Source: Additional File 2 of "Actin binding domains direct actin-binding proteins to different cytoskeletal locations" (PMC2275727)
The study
The authors express GFP fusions of two actin cross-linking proteins, filamin and α-actinin, or of only their actin-binding domains, in living Dictyostelium discoideum cells and compare where the probes are found under several conditions.

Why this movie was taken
It is one of three example movies of macropinocytosis, the uptake of extracellular fluid into large vesicles (macropinosomes), each with a different probe. By file number and caption, this one shows GFP-FLNABD, the filamin actin-binding domain fused to GFP; no label in the frames confirms the probe. The cells are probably AX2 wild type, settled on a glass coverslip. Left panel: DIC (transmitted light). Right panel: GFP fluorescence of the same field in white on black, from a laser scanning confocal microscope, collected simultaneously. The methods give 5–8 s between images; the exact interval for this movie is not stated. 25 frames; no clock or scale bar is visible in the frames shown.

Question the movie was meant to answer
Where is the probe in the cell while a macropinosome forms and is taken in, and does its signal at the macropinosome change with time?

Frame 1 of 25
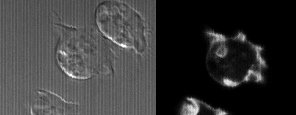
The central Dictyostelium cell is building actin-rich protrusions on several parts of its surface at once, the machinery it uses both to crawl and to drink. In macropinocytosis, as known from other work, actin polymerising under the membrane raises a cup-shaped ruffle supported by filaments from lip to base; the cup closes over fluid, and the new vesicle rapidly loses its actin coat (PMC7614961). Filamin normally dimerises and links actin filaments into a network. The probe, presumably GFP-FLNABD, keeps filamin's actin-binding domain without the rod that dimerises, so it should report where that domain finds filaments rather than cross-linking itself. The movie asks whether it joins the cup and when it leaves the vesicle.

Here the probe is concentrated in the ruffles and in a dense patch of cortex, while the smooth cortex between them is only thinly lined and the cytoplasm is dim. Two ruffle arms flank a notch open to the medium, possibly a forming cup. Inside the cell, beneath another protrusion, a probe-lined ring surrounds a dim interior: probably a recently internalised macropinosome still wearing actin, though one optical section cannot exclude a deep cup still open above or below. DIC also shows a rounded vacuole under the smooth cortex, and the probe is nearly absent there: an older endosome or the contractile vacuole. One neighbour visible in DIC lacks detectable signal, so it probably expresses little or no probe; another, cut by the field edge, expresses it and has a bright ruffle of its own.

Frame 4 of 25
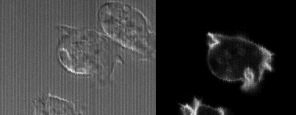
The cell has closed the notch I called a possible cup: its two arms met around the fluid within one image, and the probe lined the resulting ring on all sides, so filamin's actin-binding domain is there from cup to apparent closure. The ring still wears its coat now, though its lumen looks smaller and ruffle remains attached outside. A true seal is unproven in one optical section.

The earlier ring lost its signal faster. It was strongly lined and drawn to a point toward the overlying ruffle one image after the start, perhaps at a neck, then nearly gone in the next, about 5–8 s later if the methods' interval applies. Probably its actin coat disassembled and released the probe, but drift out of focus could look the same. A third possibility is that it was an unsealed cup that opened out again, because a new V-shaped infolding appeared in that same overlying ruffle just as the ring vanished.

The dense cortical patch also dwindled to thin cortex while the far-side ruffle persisted, so the cell is continually rebuilding its actin locally.

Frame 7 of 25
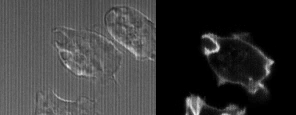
The cell is turning the V-shaped infolding into a real macropinocytic cup. Over three intervals (about 15–24 s if the methods' timing applies) it rounded into a deep bowl, and its lips now curve toward each other across a remaining gap to the medium. The probe lines the whole bowl, base as well as lips, far more strongly than the adjacent cortex, so filamin's actin-binding domain finds dense filaments throughout the cup. Actin polymerisation probably pushes the lips outward around the fluid.

The older ring shrank and dimmed, and by now only a short, probe-lined finger remains. One image earlier, paired lines ran from it to the surface like a neck, which weakens my reading of closure: it may have stayed open and emptied back out. Sealing followed by coat loss, or movement out of the section, remains possible.

Meanwhile, the far-side ruffle has narrowed, and small new protrusions rise from previously smooth cortex.

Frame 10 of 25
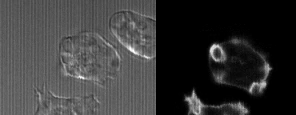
The cell has apparently sealed the bowl-shaped cup into a macropinosome. The lips nearly met in the first image and made a continuous ring in the next, so the last gap closed within about two intervals. A spike of leftover ruffle beside the seam was then drawn back as that corner of the cell rounded up, leaving the ring just beneath the surface.

The probe still lines the whole ring brightly, so filamin's actin-binding domain outlasts apparent closure by at least one interval. The inner wall now looks more diffuse, perhaps early coat loosening or a tilted wall. The lumen has narrowed: the actin coat may be squeezing the vesicle, but a shifted optical section could also do this.

At the opposite corner the probe-lined finger vanished within one image. Its neighbouring ruffle spread into an arch, then bent into a notch lined with probe and open to the medium, probably the next cup. Faint small rings in the cytoplasm may be endosomes, but are barely above background.

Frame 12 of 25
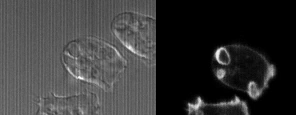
The cell appears to be uncoating its sealed macropinosome unevenly. The wall facing the cytoplasm has thinned to a fine line, while the side nearest the surface, where the lips met, stays thick with probe. About three intervals after apparent closure (15–24 s if the methods' timing applies), filamin's actin-binding domain is therefore still all around the vesicle but reduced on the inner side. Actin is probably disassembling there first, while the closure side keeps leftover ruffle actin; a tilted wall could mimic this. The lumen has widened again, which weakens my suggestion that the coat was squeezing it.

The cell has also carried the next cup to apparent closure. The notch deepened into a U still open to the medium, then became a continuous probe-lined ring one image later.

Beside the older macropinosome, a diffuse patch condensed into a compact spot with a slightly dim centre, perhaps a small vesicle or the cap of a cup. On the far side, a small spike broadened into a new ruffle.

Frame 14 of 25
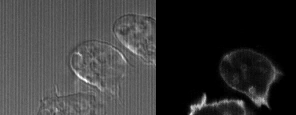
The cell is stripping the actin coats off its macropinosomes. On the older one, the cytoplasmic wall faded to a trace within one image while the surface side stayed bright, and by now only a small cortical patch remains. This supports uneven uncoating over my tilted-wall alternative. Filamin's actin-binding domain thus leaves about five intervals after apparent closure (25–40 s if the methods' timing applies). In the image before this one, DIC still showed the macropinosome as a rounded outline within the thinning ring, beside a second, probe-free vacuole. That second vacuole has lain under the membrane since before the cup closed and is now the clearer outline, so it does not by itself show that the macropinosome has survived uncoating.

The newer ring became smaller and moved inward from the spiky ruffle, consistent with detachment from the surface, then dimmed to a partial coat within two intervals. Smaller vesicles may uncoat sooner, though part may have left the section. The neighbouring cell's bright cortex argues against bleaching; local actin disassembly probably releases the probe.

The compact spot also faded, and the far-side ruffle withdrew to a thin spike, while the corner ruffle remains rich in probe. Faint cytoplasmic rings are clearer now, probably endosomes retaining or gaining a little actin.

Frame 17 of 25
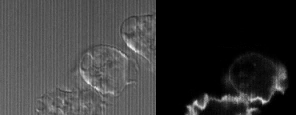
The cell has finished uncoating its macropinosomes and is concentrating actin assembly on its far side. The smaller, newer vesicle blurred to a faint patch within one image and lost detectable probe in the next; it may also have left the section. The older one is more convincing. Its last probe patch sank to ordinary cortex within one image, and at the same moment two fluid-filled spaces appear side by side near that cortex as holes in the dim cytosolic signal, each matched by a rounded DIC outline one image after the patch was last seen. The outer hole is the vacuole that was there before the cup closed. The inner one, just beside where the ring faded, is probably the macropinosome itself, now bare and still excluding the probe. That would make signal loss a release of filamin's actin-binding domain from a disassembling coat, not loss of the vesicle.

On the far side, the thin spike broadened within one image into a ruffle, then swelled into a probe-rich lobe that DIC shows as a thin, organelle-poor flap beyond the cell body. Its curved edge may become a cup, but no enclosed fluid is visible. The opposite, rear cortex is faint, but a small, weakly labelled protrusion is emerging from it, so assembly is biased toward the far side rather than confined to it.

The corner ruffle has met the labelled neighbour, and their bright cortices can no longer be separated.

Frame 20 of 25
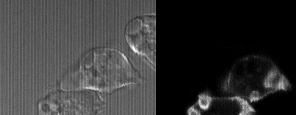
The cell is still drinking, and its labelled neighbour is too. Where the two touched, their cortices separated again, showing that the central cell owned an arched cup. It deepened over one or two intervals, then became a small ring just under the membrane within the next image. Filamin's actin-binding domain lined the arch and now surrounds the apparent new macropinosome, most strongly on the surface side, as in the earlier uncoating vesicle. The neighbour likewise deepened a notch into a cup whose lips nearly met one image ago and now form a continuous, bright ring, beside a second probe-lined ring at its edge.

The far-side lobe filled with probe, became a wedge, then resolved into an inner patch and a tip around a dimmer space. This may be fluid being enclosed, or just actin thinning as cytoplasm enters the flap.

The two bare vacuoles remain side by side as round holes in the cytosolic signal, with no probe ring on either. The inner one, probably the first macropinosome, stays in the section for the whole interval, which supports coat release rather than departure from focus. DIC also shows a thin flap spreading from the rear, with modest probe mainly along its base.

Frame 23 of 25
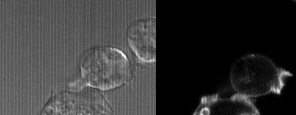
The central cell has stripped the coat from its newest small vesicle and is reshaping its far-side ruffle into what is probably another cup. The ring fell to a trace within one image and was undetectable in the next, while the surface actin beside it briefly spread into a bright band, then thinned to ordinary cortex. Filamin's actin-binding domain thus again leaves the vesicle before the surface, though movement out of the section could contribute.

On the far side, the inner patch dimmed in one image and vanished in the next, while the tip condensed into a dense outer band. That band then bent inward between two projecting corners, probe-lined and open to the medium. No clear vacuole marks the old dim space, so enclosed fluid remains unproven.

The rear flap shrank to a stubby, probe-poor projection as the cell body rounded, probably by retraction. The neighbour's ring moved inward yet still wears its coat about three intervals after it appeared complete, so coat lifetimes vary between vesicles.

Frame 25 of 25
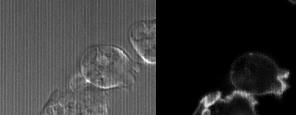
The central cell ends the movie with its far-side cup still open. The shallow, probe-lined bend sharpened into a V-shaped notch as the lobe on one side swelled, and DIC shows a smooth, organelle-poor bulge there. Filamin's actin-binding domain lines the notch and the lobe's edge while the lobe's interior stays dimmer, so the earlier dim space was more likely cytoplasm filling a flap than swallowed fluid. Actin is probably assembling along the advancing membrane, but this ruffle may yet collapse without closing.

DIC now shows a sharp, rounded vacuole deep in the cell with no clear probe ring. It lies where the inner of the two probe-free holes has sat since the first macropinosome lost its coat, so it is probably that macropinosome, bare and now well inside the cell. The link is not certain: the hole is shallower than before and the outline sharpened abruptly, so a focus change may have brought another vacuole, even the contractile vacuole, into view.

The part of the neighbour's ring still in the field remains coated about five intervals after closure, and its spiky ruffle has become an elongated loop around a dim space, perhaps another cup. The rear projection has spread again as a rounded, probe-poor flap, so its retraction was not lasting.

Overall, the probe marks cups through apparent closure, then leaves vesicles after variable delays.

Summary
Dictyostelium cells drink by using actin polymerisation to raise membrane ruffles, which fold into cups and close around fluid. As known from other work, the vesicle then rapidly sheds its actin coat (PMC7614961, PMC10806400). With 24 intervals, the movie spans about 2–3 min if the methods' 5–8 s applies. The central cell starts with several probe-rich ruffles and one probe-free vacuole under its smooth cortex. The clearest cup begins as an infolding by frame 4, becomes a deep bowl by frame 7 and apparently closes near frame 9, 25–40 s after it appeared. Its coat thins on the cytoplasmic side by frame 12, leaves only a cortical patch by frame 14 and is gone at frame 15. From then on two bare, probe-excluding vacuoles lie side by side: the outer is the old one, the inner is probably the uncoated macropinosome. Two smaller vesicles, apparently closed near frames 12 and 20, lose detectable signal within about 2–4 intervals. An early ring may instead have reopened. Actin assembly meanwhile shifts between ruffles, and the final far-side cup remains open.

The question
The movie answers partly, and most clearly for one macropinosome. The probe lines the entire cup, base and lips (frame 7), and still surrounds the vesicle after apparent closure (about frames 9–10). It then declines unevenly (frames 10–14) and is undetectable from frame 15, about six intervals or 30–48 s after closure. The most conspicuous DIC vacuole nearby was present before the cup closed, so it is not evidence of survival; the second, inner hole that appears beside the fading ring is better evidence of real coat release, though its identity is inferred from position. In the companion movie of full-length GFP-FLN, one macropinosome shows this directly: its ring fades while its dark lumen persists and moves inward. A smaller ring at frame 20 disappears by frame 22, but the visible part of the neighbour's ring stays coated through frame 25. Sealing is unproven in single optical sections, focus drift could remove some rings, and nothing in the frames confirms the probe's identity.

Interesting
First, the clearest macropinosome uncoats on its cytoplasmic side before its surface side: the difference appears one interval after closure and reaches more than twofold by frame 12. Actin disassembly may start away from the closure site, or leftover ruffle may feed the surface side. The order is not general: in the companion GFP-FLN movie a thin arc lingers on the cytoplasmic side late in uncoating. Moderately sure for this vesicle; test with fast 3D imaging of the probe, an independent actin marker and a fluid dye.

Second, coat lifetime varies: the neighbour's vesicle keeps its coat for at least about five intervals, the central cell's small vesicle for about one or two. The first macropinosome, at about six, shows that the neighbour's is not exceptional. Vesicle size, cell state or stabilisation of actin by higher probe expression could explain the spread. Sure of the difference in signal, unsure of the cause; relate lifetime to vesicle volume and probe level across many cells.

Third, the central cell extends smooth, rounded, probe-poor flaps at its rear (frames 20, 25). They may be pressure-driven blebs, or thin lamellae missed by the section. Low confidence; test with a membrane marker, 3D imaging and myosin II-null cells.

